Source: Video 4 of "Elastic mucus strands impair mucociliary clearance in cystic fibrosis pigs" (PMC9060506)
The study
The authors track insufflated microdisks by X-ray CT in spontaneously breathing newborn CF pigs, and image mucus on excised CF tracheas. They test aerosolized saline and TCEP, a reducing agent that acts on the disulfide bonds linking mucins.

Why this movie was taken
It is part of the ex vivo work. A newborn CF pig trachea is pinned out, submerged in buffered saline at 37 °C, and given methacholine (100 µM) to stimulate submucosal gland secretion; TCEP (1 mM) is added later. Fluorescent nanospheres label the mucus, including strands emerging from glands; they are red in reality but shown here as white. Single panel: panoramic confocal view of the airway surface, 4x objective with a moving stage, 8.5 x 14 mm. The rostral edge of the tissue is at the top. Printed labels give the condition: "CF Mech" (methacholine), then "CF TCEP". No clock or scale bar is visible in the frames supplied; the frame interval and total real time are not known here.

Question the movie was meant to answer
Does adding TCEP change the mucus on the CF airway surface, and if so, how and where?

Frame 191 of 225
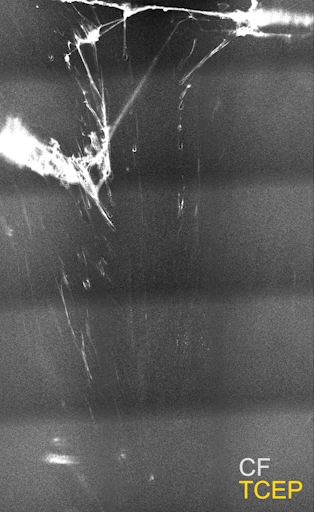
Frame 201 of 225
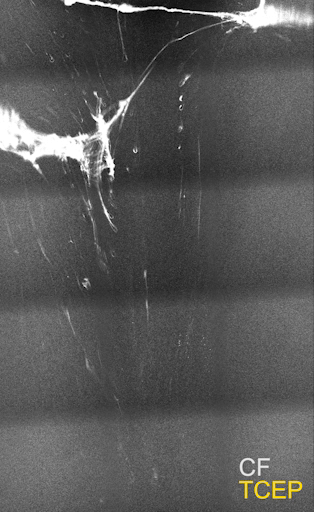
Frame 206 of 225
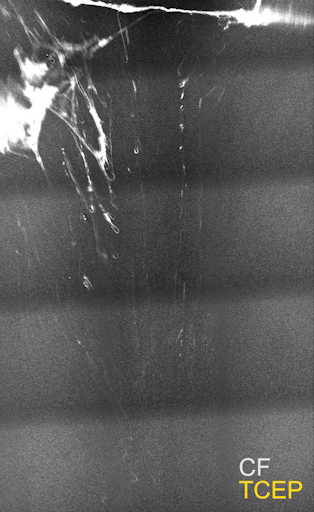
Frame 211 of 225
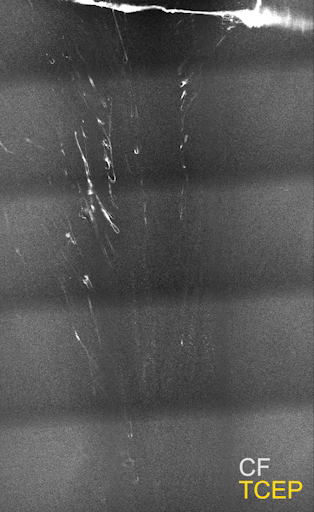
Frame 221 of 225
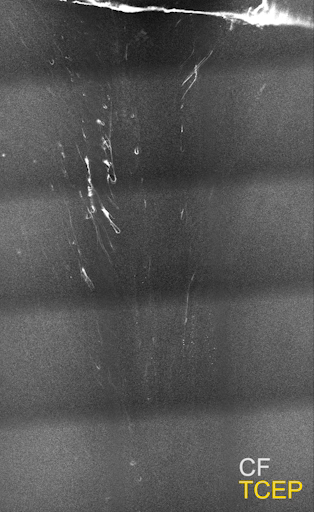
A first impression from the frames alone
Surviving ends are closed hairpins with two rostral arms. Several remnants are loops closed caudally, some with two arms running rostrally, instead of single frayed ends. If a strand breaks and leaves a plug in a duct, one thread would be expected. A hairpin suggests mucin draped round a post, drawn as a sheet or tube from the rim of a duct, or emerging as two threads from one opening. A strand held only by draping could resist pull without any bond at the anchor and be released by cutting either arm. That mechanism is a guess.

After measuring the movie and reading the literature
Some mucus strands keep closed, looped roots
After a reducing agent strips mucus from one cystic fibrosis pig windpipe, 3 of 22 leftover strand ends are clear small loops closed at the rear end, and a similar looped root was measured on one strand before the drug, so the loop may be the shape of the root rather than a product of cutting; what it is made of is untested.

The question is how a mucus strand is held at its gland once TCEP has cut it. The first reader saw closed hairpins among the remnants and guessed that mucus might be draped round a post.

What is not tested comes first. There is no z-stack, duct marker or mucin stain, and no other movie shows strand roots, so material and mechanism are inference from one trachea.

Loops exist, in a minority. Of 22 hand-picked caudal ends, three (A, B and the stub C) have two bright arms with a deep valley in all three late panoramas. A larger control weakened my first reading: 12% of points along isolated strands also pass a weak two-peak test. A, B and C lie above nearly all of these; I, F and E do not in every panorama. B is widest at its closed end and merges into one strand 220-270 um rostrally, so it is an eyelet on one strand rather than two free arms; A does have two long arms.

Is the loop made by cutting? Strand F, outside the tangle, has two arms about 80 um apart that meet caudally in the four panoramas at frames 88-103, just before TCEP; its dips exceed the 95th but not the 99th percentile of the control, and are weaker earlier. B is clearly two-armed before release, after TCEP, at 123-133, but before TCEP its visible hook does not beat the control. C's supposed ring failed its measurement and A is hidden. So a looped root before cutting is measured for one strand, and recoil folding is not excluded for A and C.

The favoured reading is the outlined, widened root of a strand. Published work reports coated gland bundles, goblet cells in the terminal duct and beads that do not stain the bundle itself, so an outline is plausible. Size speaks against it: two dark ovals in Video 3, presumably ducts, are about 24 by 50 um and CF bundles about 27 um, while loops are 54-149 um. Paired rootlets from one or neighbouring openings fit almost as well. Draping has no direct support, although sliding could be checked only in the last panoramas.

The source paper shows these loops: Fig. 4B arrows A and B as 'Retained Proximal Fragments', without comment on shape in what I read. Nearest outside work is PMC5596833 and PMC8620232, on bundles at gland openings. What is left as new is the closed shape of some roots, modest until high-magnification z-stacks with duct and mucin labels are made before and during TCEP.

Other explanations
1. Two threads or rootlets from one or two neighbouring openings (27%). For: A's two unequal long arms; B's arm pulled sideways at 183; widths above a single oval. Against: rounded continuous closed ends of B and C. Not separable from the best explanation at 27 um/px.
2. Draped round a post, unbonded (6%). No post seen; B's arms merge. Neither A nor B slides in frames 213-223 (template shift 1 px or less), but earlier template matches were poor, so sliding before 208 is untested.
3. Single thread folded back after recoil (7%). Against: F is two-armed before TCEP, and B has dips near 50 while still attached. Not excluded for A, whose earlier state is hidden, or C, whose ring was not confirmed and whose U appears at 188 as its strand leaves.
4. Averaging or display artefact (10%, raised after). The paper averages to highlight stationary strands, and 12% of isolated strand points pass a weak two-peak test. Against for A, B, C: dips above nearly all controls in repeated panoramas, and B is widest at the apex, unlike a swinging strand. For I, E, H it remains open.

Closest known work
Nearest: PMC9060506, the source (opened): same trachea, fragments shown and arrowed, shape not discussed.
PMC5596833 (opened, passages): piglet gland bundles of 20-30 um with MUC5B core and MUC5AC coat leave gland openings; goblet cells in the terminal duct; 40 nm beads do not stain the bundle. No loops in the passages read.
PMC8620232 (opened, passages): bundles 58 um at openings against 26 um on the surface in WT, no thickening in CF; beads gather on goblet-cell threads. No closed loops in the passages read.
PMC10661087 (opened, passages): simulated bundles buckle and fold at the front of a moving strand, not at a root.
Left as new: only the closed, two-armed shape of some strand roots, seen before and after TCEP. Two lab papers tried by recalled id (PMC4346163, PMC6413773) were not in the open collection, so they are unchecked.

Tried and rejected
My earlier claim that single strands are never doubled: withdrawn. C's ring before release: not confirmed by measurement. B's loop before TCEP: visible, below control. A before release: hidden by neighbours. First search for F before TCEP was centred in the wrong place and found nothing; recentred on the automatic detection, it is two-armed. U-template statistics: too few late hits, mixed orientation early. Dark interior as a duct hole: rejected, dark rims also flank bright strands. Apex tracking before frame 208: poor matches. Loop width against duct: mismatch, only two ovals. Literature searches found no loop or hairpin at gland ducts.

